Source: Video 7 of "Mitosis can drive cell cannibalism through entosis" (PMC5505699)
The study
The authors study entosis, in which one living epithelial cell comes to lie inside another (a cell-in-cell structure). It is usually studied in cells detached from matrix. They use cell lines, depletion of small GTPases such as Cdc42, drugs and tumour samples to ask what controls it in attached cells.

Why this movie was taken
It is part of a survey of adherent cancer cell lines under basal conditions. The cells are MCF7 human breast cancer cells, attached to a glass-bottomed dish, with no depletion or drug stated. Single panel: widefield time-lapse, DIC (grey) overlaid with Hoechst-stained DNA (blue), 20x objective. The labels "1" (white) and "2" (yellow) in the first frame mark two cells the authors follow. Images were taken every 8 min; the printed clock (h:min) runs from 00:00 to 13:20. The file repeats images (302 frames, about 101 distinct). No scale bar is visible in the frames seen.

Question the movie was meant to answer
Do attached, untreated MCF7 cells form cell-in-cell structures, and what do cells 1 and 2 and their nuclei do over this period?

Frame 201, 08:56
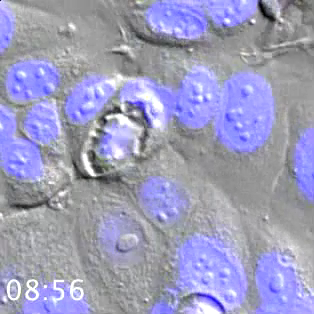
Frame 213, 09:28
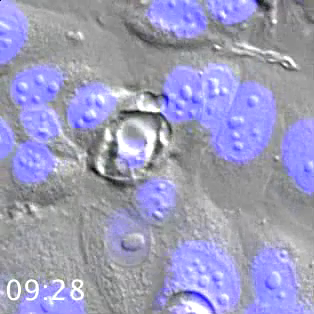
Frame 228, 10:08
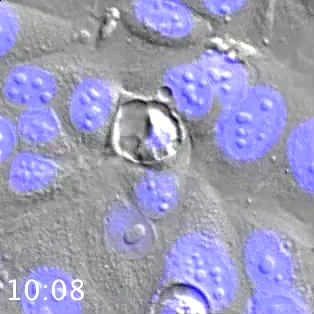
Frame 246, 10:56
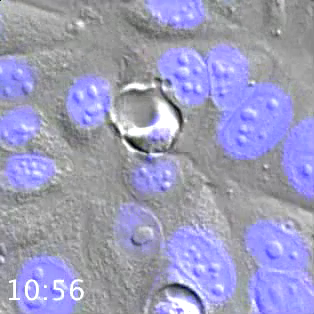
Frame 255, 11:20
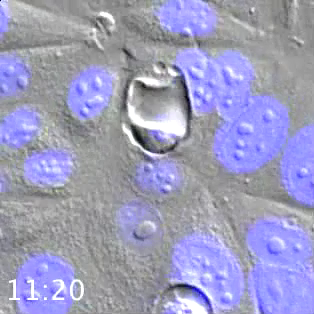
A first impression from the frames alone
Hoechst-positive speck, and briefly a thin strand, between the engulfed daughter and her sister long after their tether seemed gone. Seen: at 09:28 a thin line runs from the dense inner cell across the vacuole base toward the sister's nucleus. From about 09:52 to 10:56 a small Hoechst-positive spot sits in the narrow gap between the vacuole base and that nucleus in several time points; it is not evident at 11:20. The notes place tether loss near 06:40-06:48 and do not mention this spot. Inference: the sisters may still be joined by a chromatin bridge or midbody remnant, the sister may carry a micronucleus made from bridge chromatin, or DNA may be leaving the vacuole. The possible stalk speck at 04:00-04:16 makes a segregation error worth considering. If real, an inner cell in a vacuole could remain physically linked to a free sister. Out-of-focus chromatin or chroma bleed could mimic it.

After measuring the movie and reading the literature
A brief DNA-stained speck beside an engulfed cell
In one cell pair, for about an hour, a small spot of DNA stain sits between the compartment holding a swallowed cancer cell and the nucleus of its free sister, but nothing in the movie shows that it joins the two cells.

The tests this claim needs most, the raw Hoechst channel, z-sections and a membrane or midbody marker, cannot be run on this file, and two searches for control spots across the field gave no support. What follows concerns one speck in one cell pair.

An MCF7 daughter is taken into a neighbour just after division while her sister stays outside. A thin neck joins them in DIC until about 06:30. That is expected: the source paper shows a midbody between an internalising daughter and her free sister.

The first reader proposed that a link persists, or leaves a DNA trace, three hours later. The speck is there at 9 of 9 time points from 09:52 to 10:56. Its peak exceeds the largest value on the opposite rim of the same nucleus at 8 of 9 points, but the dip separating it from the nucleus exceeds control at only 4 of 9. It then fades into a bulge, and a weaker patch returns at 11:36-11:44.

The strand is not supported as chromatin. The line at 09:28 is seen in DIC, lasts one time point, ends at the vacuole wall and carries no Hoechst signal below y 172. A retraction fibre or fold of the dying cell would suffice (inference).

Movement gives a limited clue. Between 09:52 and 10:24 the speck shifts about 48 degrees around the sister's nucleus while the main nucleolus keeps its place, and it keeps 8-10 px from the vacuole wall. That speaks for a separate body pushed by the vacuole, or for an optical effect at the contact. However, most of the shift falls in the first three or four points, the first is weak, and from 10:08 on the speck keeps a constant offset from the nucleus, as a bleb would. Single-plane 0.45 NA widefield, shown as a compressed overlay, cannot decide.

Nothing is seen to cross the wall, no stained thread joins the sisters, and no spot is recognised between loss of the neck and 09:44. A persistent chromatin bridge is therefore unlikely. Exit of DNA from the vacuole is also unsupported: the speck starts away from the wall and later nears it. A micronucleus or chromatin fragment of unknown owner is the simplest biological reading, at somewhat under even odds; such bodies are common in cancer cells (established knowledge).

The passages read do not mention the speck, and Fig. 6a skips these times. The other live movies opened lack Hoechst, so repetition is untestable. Interest is low.

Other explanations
1. Optical or display effect, about 27%. Refraction and blur at the vacuole edge, the additive overlay (blue clips over bright DIC but not in the dark fringe) and chroma blocks can sharpen a faint patch. For: it occurs only while vacuole and nucleus are close, lies by the dark fringe; 0.45 NA widefield. Against: at 10:16-10:32 high blue excess in pixels of ordinary grey (about 140), with a dip below.
2. Bleb or edge of the sister's nucleus, about 20%. For: constant offset from the nucleus 10:08-10:56; merges with it at 10:40-11:12. Against: the dip, and the early slide with nucleoli stationary.
3. DNA leaving the vacuole, about 5%. For: a dying cell with fragmenting chromatin nearby. Against: no frame shows crossing; first seen 8-10 px from the wall, and the gap closes later, opposite to exit.
4. Persisting chromatin bridge or midbody link, about 3%. For: the sisters were tethered until about 06:30. Against: no resolved blue thread in the tether, no spot between about 06:40 and 09:44, an unstained strand, no structure crossing the wall. A midbody remnant would not be expected to stain with Hoechst (established knowledge).

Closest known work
Nearest opened: PMC5505699 (source; passages and Figs 2, 6). Same system; early midbody tether between engulfed and free daughter. What is left as new is only a late Hoechst speck of unknown nature in one cell pair. PMC6076230 (opened, keyword passages): entotic engulfment with aberrant host mitosis and genomic instability; different, as the effect is in dividing hosts and no speck between sisters is in the passages read. PMC10907354 (opened, keyword search only): entosis review; the terms micronucle, midbody, sister and DNA returned only references. PMC6505630 and PMC4855533 (abstracts only): micronuclei from lagging chromosomes; chromatin trapped in the abscission bridge; ordinary kinds of event without cell-in-cell. PMC13743039 (abstract only): unresolved DNA bridges joining sister cells in C. elegans; no engulfment.

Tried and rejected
Ring-maximum test around all nuclei: it came out against the speck at face value. The sister was measured at only 2 of the 9 speck time points that matter with a high value (10:48 and 10:56, 64th and 75th percentile of other nuclei; 10:08 42nd percentile, placed elsewhere on the rim). I judge the test non-discriminating because the mask swallowed the speck and neighbouring nuclei raised the controls, but it gives no support. Blind blob searches: too permissive (1240 detections, 570 tracks), triggered by nuclear texture and chroma blocks. So similar-strength blobs are common at nuclear rims in this file and there is no field-wide false-positive rate. Possible stalk speck at 04:00-04:16: weak blocky colour at the neck beside strong chromatin, no resolved body afterwards; not accepted as a segregation error. Clipping in the dark fringe alone does not explain the dip at 10:16-10:32.

